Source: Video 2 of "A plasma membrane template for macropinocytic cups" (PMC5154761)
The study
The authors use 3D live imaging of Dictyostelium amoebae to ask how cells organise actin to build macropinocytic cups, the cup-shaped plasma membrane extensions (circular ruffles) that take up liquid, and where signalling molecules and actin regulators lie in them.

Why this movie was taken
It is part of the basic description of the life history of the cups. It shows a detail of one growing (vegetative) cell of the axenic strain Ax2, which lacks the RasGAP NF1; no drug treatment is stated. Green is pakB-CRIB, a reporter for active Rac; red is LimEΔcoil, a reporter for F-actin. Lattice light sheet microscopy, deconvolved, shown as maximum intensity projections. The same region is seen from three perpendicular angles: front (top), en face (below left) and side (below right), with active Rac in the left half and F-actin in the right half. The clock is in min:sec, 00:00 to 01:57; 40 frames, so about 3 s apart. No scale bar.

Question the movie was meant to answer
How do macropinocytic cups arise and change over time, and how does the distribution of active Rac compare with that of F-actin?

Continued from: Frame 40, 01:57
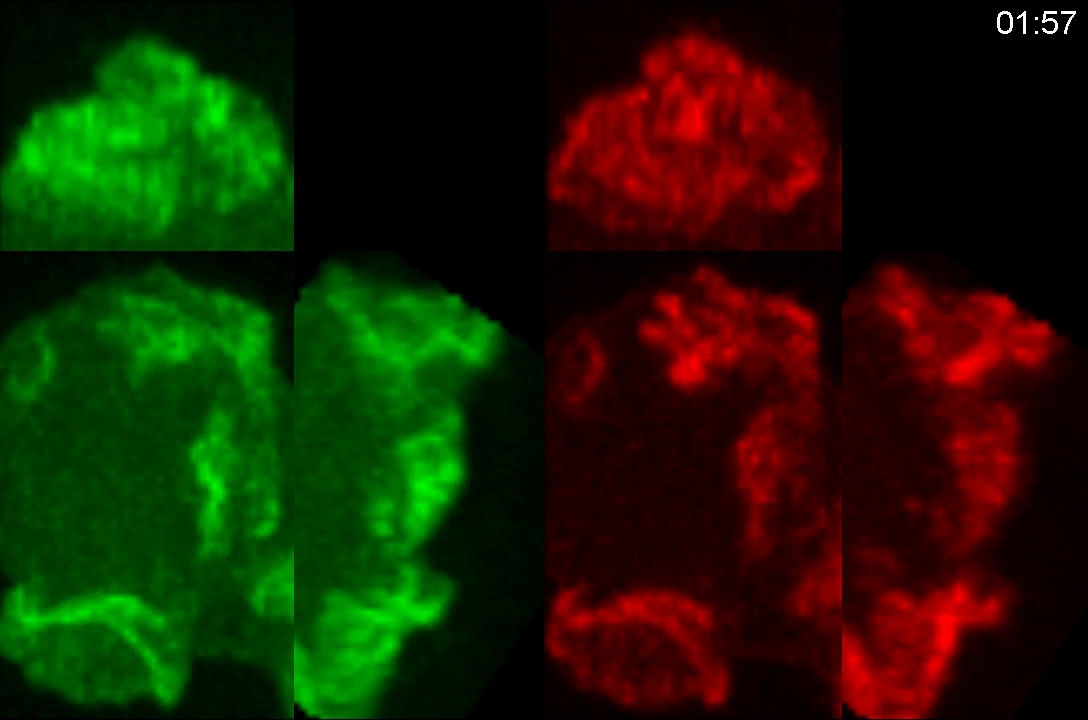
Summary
Dictyostelium builds macropinocytic cups by polymerising actin around a signalling patch in its membrane. From other work, the patch carries active Ras and PIP3, and SCAR/WAVE at its edge works with Rac to drive Arp2/3. Here, a small cup present at 00:00 opened along one axis by 00:15, as a rounded, Rac-rich body at its base separated and vanished. By 00:30 it was a broad ring, with active Rac across its face and F-actin strongest at the rim. Its walls rose unevenly by 00:45 and folded by 01:00. By 01:12 its interior had cleared of both reporters, the cell body bulged out there, and three domains remained, probably because the patch split. The central fragment flattened and lost both reporters by 01:36, probably by retraction. The lobed cluster shed a small ring, perhaps a macropinosome, and became paired cups, one of which expanded from 01:48 as its partner failed. The long band reorganised into rings and folds. At 01:57 several Rac- and actin-rich cups and ruffles remained, and no closure had been proved. Loss of NF1 raises Ras activity and enlarges macropinosomes (PMC4374526), which probably favours such large, unstable patches.

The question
The movie answers partly. It shows clearly that a small cup can widen, fold and divide into daughter cups (00:00–00:30, 01:00–01:42), so existing cups are one source of new ones. It does not show how the first cup began, as it already existed at 00:00, or whether any cup sealed, as there is no fluid marker. The comparison of reporters is clearest at 00:24–00:30: active Rac fills the cup, whereas F-actin is enriched at the rim and speckled inside. The paired cups at 01:36–01:42 repeat this. During folding and splitting the two largely overlap, and projection blurs rim and base. Active Rac therefore marks the cup broadly, as found in other Ax2 cells (PMC7416115), and does not alone predict where F-actin is densest.

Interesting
1. Failing or detached structures lose pakB-CRIB before LimEΔcoil. The half-way falls are about 15 s apart in the neighbouring ring (near 00:09 and 00:24), and about 4–6 s apart in the small ring and central fragment (01:12–01:33). Failing cups elsewhere likewise lose PIP3 before F-actin (PMC7614961). Rac shutdown may trigger disassembly. Confidence is moderate: there are few cases and sampling is every 3 s. Faster imaging and optogenetic Rac inhibition would test this.

2. The large cup clears centrally while its edges stay active and form daughters. The patch may exceed a stable size, a limiting component may be depleted, or an inhibitor may build up behind the expanding edge, which splits cups in a model (PMC8560551). Splitting is clear; its cause is uncertain. Imaging Ras and PIP3 alongside Rac, and comparing patch size at splitting with and without NF1 restored, would separate these.

3. In the pair, one cup expands as its partner fails, and their dividing wall becomes the winner's rim (01:48–01:54). Neighbouring cups may compete for SCAR/WAVE or other regulators. Confidence is low, from one case, although the surviving dividing wall argues against fusion. Many pairs should be tracked with labelled SCAR/WAVE and PIP3, and one partner locally inhibited.

